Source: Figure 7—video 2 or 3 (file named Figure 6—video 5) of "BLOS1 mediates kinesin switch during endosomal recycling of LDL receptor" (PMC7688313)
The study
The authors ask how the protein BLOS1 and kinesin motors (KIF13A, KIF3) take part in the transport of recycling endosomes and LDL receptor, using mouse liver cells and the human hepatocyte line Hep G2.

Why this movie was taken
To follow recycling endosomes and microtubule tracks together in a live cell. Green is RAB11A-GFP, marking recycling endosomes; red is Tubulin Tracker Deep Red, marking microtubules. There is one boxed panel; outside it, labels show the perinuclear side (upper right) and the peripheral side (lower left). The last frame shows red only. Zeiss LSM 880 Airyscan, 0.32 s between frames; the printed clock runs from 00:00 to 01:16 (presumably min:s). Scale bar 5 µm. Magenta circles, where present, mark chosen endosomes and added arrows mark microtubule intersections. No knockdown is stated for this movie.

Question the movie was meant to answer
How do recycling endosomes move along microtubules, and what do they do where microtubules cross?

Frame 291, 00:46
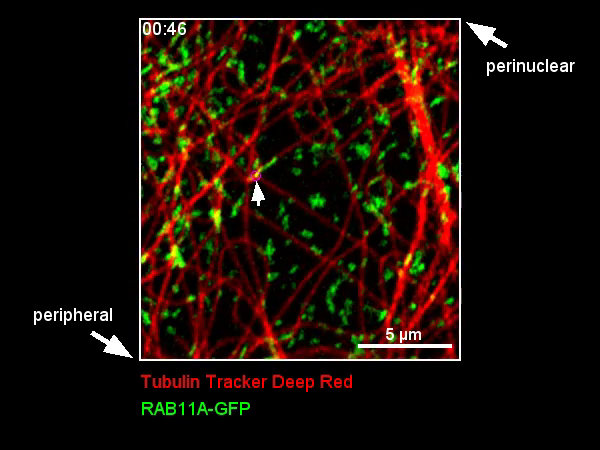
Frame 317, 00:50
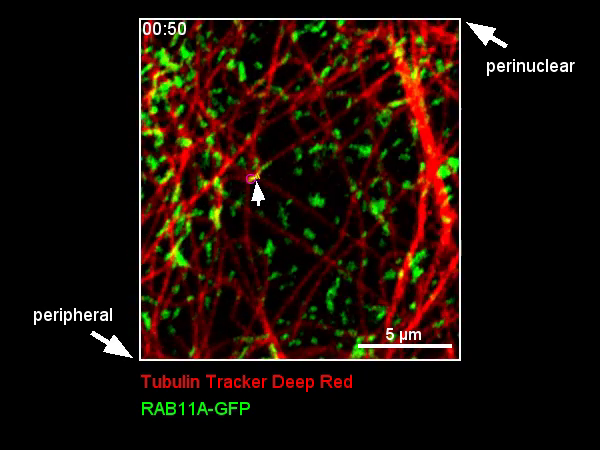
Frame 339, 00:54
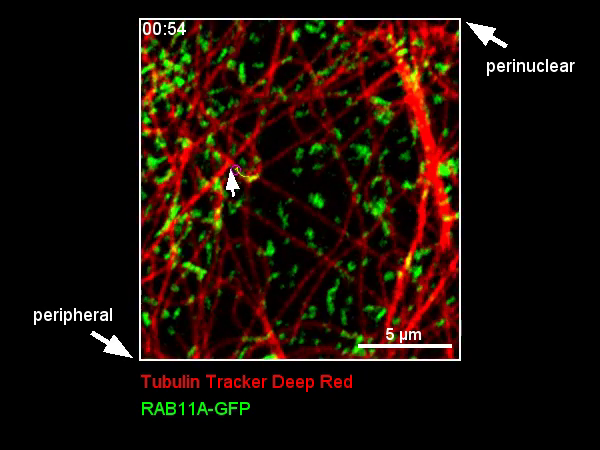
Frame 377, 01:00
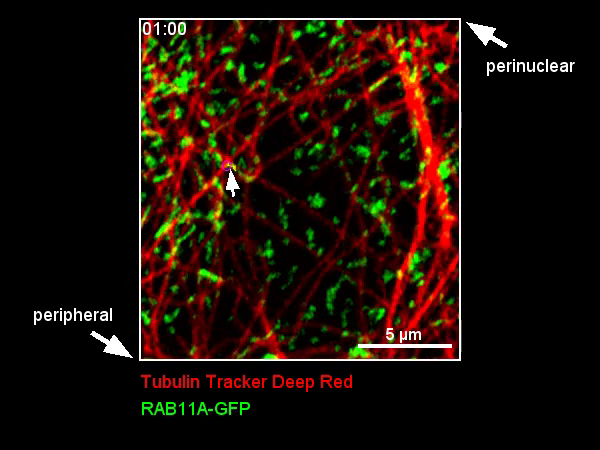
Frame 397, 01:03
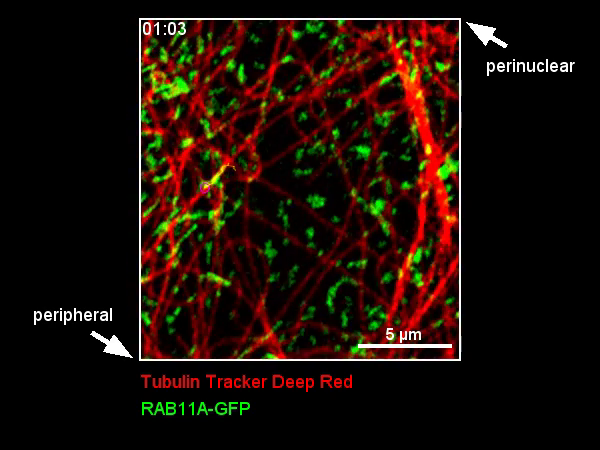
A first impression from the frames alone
A carrier stretches round a bend between two junctions, and its front runs only when its rear lets go. Seen: the front leaves the node near 00:50 and stops at the thick filament (about 00:54-00:59) while most RAB11A signal stays about 1 µm behind, joined by a dimmer strand. The rear signal falls and leaves the node by about 01:01, just as the front turns and runs at about 0.5 µm/s. Inference: the second pause may be set partly by tension from a rear still anchored at the previous junction, so the pause at a crossing need not be caused by that crossing. Single-point tracking of the tip would misattribute it. The strand may instead be a neighbouring endosome.

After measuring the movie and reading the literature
Endosome slides past two junctions with little stretching
A recycling endosome that seemed to stretch until its rear let go is, in this one example, a rod about 1.2 µm long whose two ends left the second junction within one movie frame of each other.

What could not be tested comes first. This is one carrier with two pauses in one compressed, annotated movie. The other marked carrier has another tubule behind it and its rear cannot be followed, the other Airyscan files are one recording of reversals, and no membrane was cut. Cause and mechanism stay untested.

Recycling endosomes travel outward along microtubules and often pause where these cross. The first reader saw a carrier reach round a bend from a node to a thick filament, leave most of its RAB11A behind, and run once its rear let go, and inferred tension from an anchored rear.

Part of this is seen. Between about 54 and 59 s the carrier lies across both junctions and its node end is brighter. But the merged image flatters the strand, because the authors' trajectory contains green and appears identically in the red-only repeat of the movie. With the drawing masked, a real continuous link remains.

The cleaned kymograph shows a rod whose front and rear slide in parallel. Its length is 1.23 µm in the first pause, 1.15 in the slide, 1.29 in the second pause and 1.31 in the next slide. At the second junction the rear restarts at 58.82-58.88 s and the front at 58.88-59.12 s over six settings. The rear is nominally first, but by less than one 0.32 s frame. A synthetic control shows that a lead of half a second would be seen there. Node signal falls as front signal rises, as a sliding rod predicts. The brightest point stays put while the tail slides up behind it, so part of the "rear mass" is local brightness.

Some measurements go against a perfectly rigid rod. It is 12% longer in the second pause than in the first slide. At the first restart the rear leads by 0.3-1.1 s in five of six settings, though the front is then hidden by the drawn circle. Total signal falls from 3166 to 2336 before the run.

In the first pause only the tip was at a marked crossing, with the tail on a thin filament where I see no crossing. It is inference that the second stop likewise needs no rear anchor.

What survives is modest: a carrier this long can touch two crossings, so tip tracking alone cannot assign its pause to one. The source paper already describes pausing at intersections and passage without measuring both ends in its figures. Two-ended tracking of mitochondria found that most outward-moving rods keep their length (PMC6013701). Stretch and release is not supported here.

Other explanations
1. Rear anchored at the node, front held by tension (the reader's claim). For: rear sits at the node; length 12% greater than in the first slide; tail nominally first by 0-0.3 s at restart. Against: no shortening at restart (1.31 µm), no lead beyond one frame, similar length in the first pause (1.23 µm) with no crossing seen at the tail. About 12%. A tail lead at the first pause, if real, cannot be release from a previous junction unless one was missed there.

2. Two endosomes bridged by the drawn track. For: the track is green-positive, a fixed spot sits at the node, total signal is not exactly conserved. Against: real off-track signal fills the gap, and both ends move in parallel. About 5%.

3. Held at both junctions, along its length, or for a reason unrelated to crossings. The ends cannot be separated in time, so this is not excluded; it is compatible with a fixed-length rod. About 25% for some contribution, overlapping with the best explanation.

4. Bleaching, focus or spliced frames. Static neighbours show no matching fall; no repeats between sampled frames. About 3%.

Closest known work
PMC7688313 (source, passages read): same behaviour, pause at an intersection then passage; does not follow both ends.

PMC6013701 (opened in passages), nearest for method: leading and rear tips of rod-shaped mitochondria tracked separately; most outward-moving rods keep their length, inward ones shorten. Differs in organelle and does not treat crossings in the passages read. What is left as new is one two-ended trace of a recycling endosome across two junctions, which is an example and not a finding.

PMC9081326 (opened in passages): review of KIF13A and recycling tubules, tug-of-war in tubule extension; no front/rear release at crossings there.

PMC5461480 (abstract only): cargo at actin intersections. PMC2533098 (abstract only): myosin-Vb as a tether on peripheral endosomes. Bálint 2013, cited by the source, was not found by my search.

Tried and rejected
Taking the merged strand at face value: part is the drawn track. That it is only the drawn track: signal remains where none is drawn. Rear-first release by more than a frame at the second pause: not found at 6 settings, with a lag control. The first restart did not give simultaneous ends in 5 of 6 settings and is reported as unresolved. Second carrier of the main movie: viewed, not trackable at the rear. A streak from node to filament at about 37-39.5 s looks like a small separate spot moving on while the carrier stopped; whether it split off is undecided and unused. Length spikes such as frame 385 come from merging with static endosomes.

